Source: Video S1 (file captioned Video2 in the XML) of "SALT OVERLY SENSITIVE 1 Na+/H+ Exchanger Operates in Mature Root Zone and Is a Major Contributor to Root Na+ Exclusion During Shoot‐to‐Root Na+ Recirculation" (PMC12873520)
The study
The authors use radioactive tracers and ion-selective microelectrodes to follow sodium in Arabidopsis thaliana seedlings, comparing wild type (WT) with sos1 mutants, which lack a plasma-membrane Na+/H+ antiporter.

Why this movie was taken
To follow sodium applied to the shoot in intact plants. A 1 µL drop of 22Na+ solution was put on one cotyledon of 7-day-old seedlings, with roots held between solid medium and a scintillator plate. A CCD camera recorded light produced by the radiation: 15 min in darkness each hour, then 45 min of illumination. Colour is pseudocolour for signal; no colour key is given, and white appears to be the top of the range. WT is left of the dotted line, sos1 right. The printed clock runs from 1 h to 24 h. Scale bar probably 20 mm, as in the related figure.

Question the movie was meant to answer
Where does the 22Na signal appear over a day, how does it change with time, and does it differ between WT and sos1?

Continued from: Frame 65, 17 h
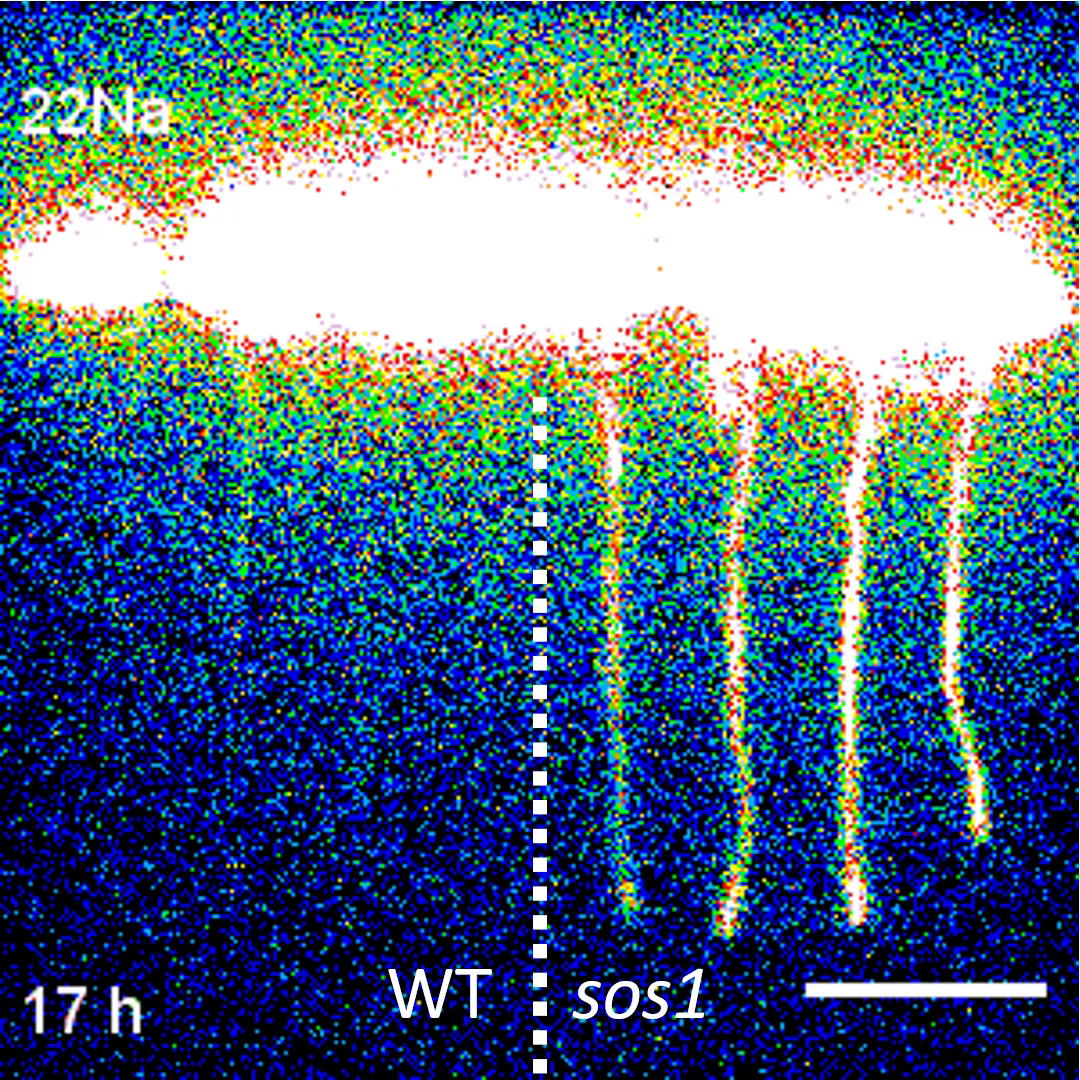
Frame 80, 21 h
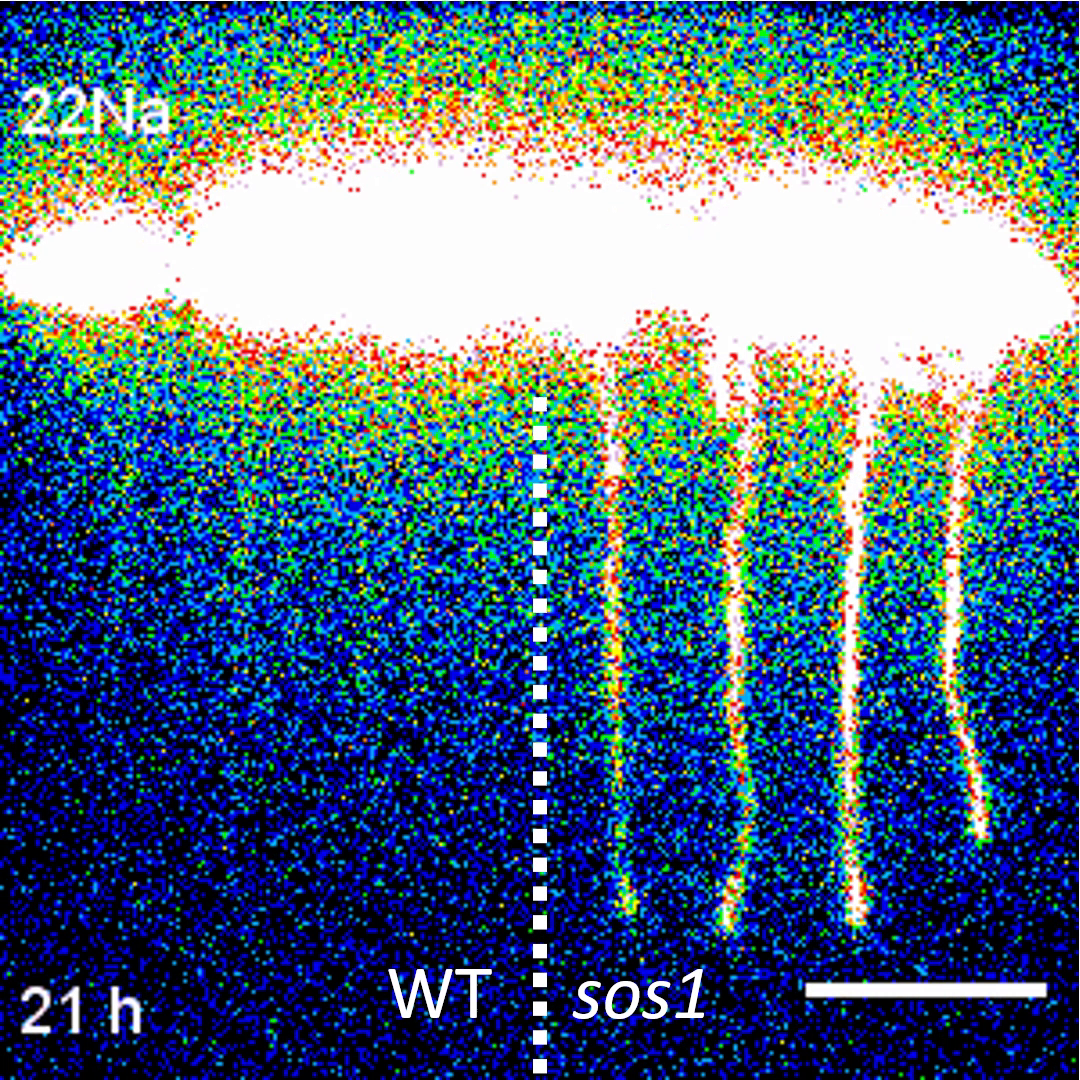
The sos1 roots have reached a near-steady sodium load, with gains and losses now roughly balanced. All four tracks persist to their tips, but the apical filling of 14-17 h does not continue, and both the cores and the unsaturated margins of the roots are level within counting noise. The diffuse signal between and beside these roots still creeps up, however. Slow leakage of sodium into the medium would do this, but so would radiation spreading from small gains hidden by saturation.

The sos1 tips show no measurable advance over 4 h (less than about 0.3 mm if the bar is 20 mm), extending the slowdown seen at 17 h. Sodium toxicity in cells lacking SOS1 could be stopping elongation, and a stalled apex would draw in less phloem sap, which might help explain the plateau. However, WT tips are too faint to follow at this stage, so a general effect of the setup cannot be excluded.

WT roots remain largely cleared, with a weak residue in the upper tracks that is about as strong as at 17 h, although the shoots stay saturated.

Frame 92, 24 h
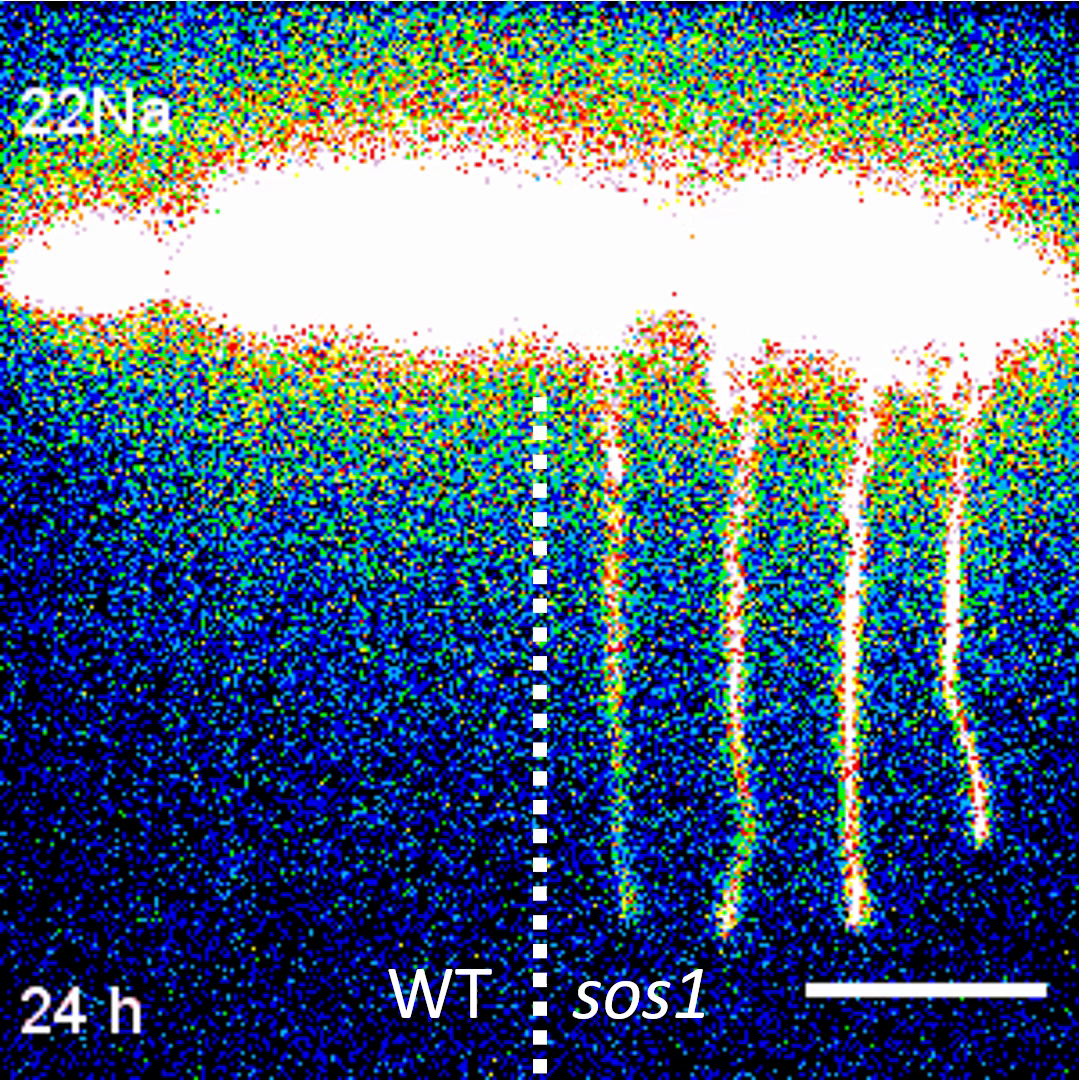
The sos1 roots hold their sodium at a steady load, while the WT roots keep only a small residue. All four sos1 tracks still run to their apical spots, with no change in the roots from 21 h beyond counting noise, so sodium that entered these roots in the first hours has not been lost on the scale seen in WT. The balance could be slow delivery matched by slow loss, or sodium locked in vacuoles with little exchange; saturation would hide small changes in the strongest roots. The haze around the sos1 roots is slightly stronger than at 17 h, which leaves room for slow leakage or a small hidden gain.

The sos1 apical spots advance by no more than about 0.2 mm over the last 7 h (if the bar is 20 mm). I read this as stalled growth, but a root growing on without fresh tracer could also leave its labelled tissue behind.

A weak upper track, roughly a fifth of its 2 h signal, still persists in at least one WT root. SOS1 is thus needed to keep shoot-derived sodium from building up in roots, most simply by exporting it. The movie does not show whether WT sodium went to the medium or back to the shoot.

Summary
Arabidopsis seedlings send sodium from cotyledon to root, probably in the phloem, and SOS1 limits how much stays in the root. At 1 h nearly all tracer is in or on the shoots, with one probable WT root track. By 2 h both genotypes carry narrow tracks, and WT roots hold at least as much as sos1, so entry does not require SOS1. WT load peaks at 2-3 h; the upper root then drains while tip spots strengthen until about 5 h, as if a pulse were passing. About two-thirds of the WT signal has gone by 8 h, and a weak residue persists to 24 h. In sos1, the filled stretch extends down the root and the tips load strongly until about 11 h, then gain slows, and the root load is roughly steady from 17 to 24 h. SOS1 at the plasma membrane, known from other work to export Na+ using the proton gradient [PMC9009148], most simply explains WT clearance, although a supply that falls only in WT could contribute. Without SOS1, delivered sodium is retained, possibly partly in vacuoles. Advance of sos1 tip spots slows steadily from about 0.45 mm per hour at 5-8 h (if the bar is 20 mm) and has almost stopped after 17 h.

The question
The movie answers this clearly for roots and only partly for sodium's fate. Signal stays saturated in both shoots throughout. WT roots gain it transiently (peak 2-3 h), have lost much by 5 h and keep a small residue from 8 h through 24 h. The sos1 roots strengthen through 5 and 11 h, brighten at their tips, and hold their load at 17 and 24 h. The 5, 11 and 24 h frames show the difference best. Saturated shoots hide loading and return, and no released tracer is distinguishable around WT roots, so export to the medium is inferred. Few plants, visible variation and a saturated scale without a key prevent reliable quantities.

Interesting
1. WT roots peak early and then lose most sodium, although their shoots remain saturated. In the study's other movie (genotype not printed, presumably WT), 22Na also passes through roots transiently, but the strongest pulses peak at different hours, from about 5 to 13 h, while 32P and 137Cs keep building up in roots. That argues against a general halt of phloem flow or one shared moment of activation. Bursts of sodium loading, each followed by removal, fit better. The transient is fairly certain, its cause is not. Counting 22Na hourly in shoot, root and medium, with root flux measurements and a pathway mutant such as sos2, would separate these.

2. The sos1 tip spots advance for hours, then stop. Sodium toxicity may arrest growth, or new apical tissue may grow on unlabelled. One WT root's labelled end also moved about 2 mm between 5 and 11 h, then became too faint to follow, so a late slowdown in WT cannot be tested here. Slowing of the spots is fairly certain, toxicity is a guess. Brightfield imaging of both genotypes, with and without sodium, would test it.

3. The sos1 roots hold sodium most strongly in upper root and tip, with a dimmer stretch between that narrows as the filled region extends downward and stays plain in two plants. Mature tissue and apex may be separate stores. I am fairly sure of the pattern, less of its meaning. Sectioned autoradiography and SOS1 restored only in stele or tip would test it.

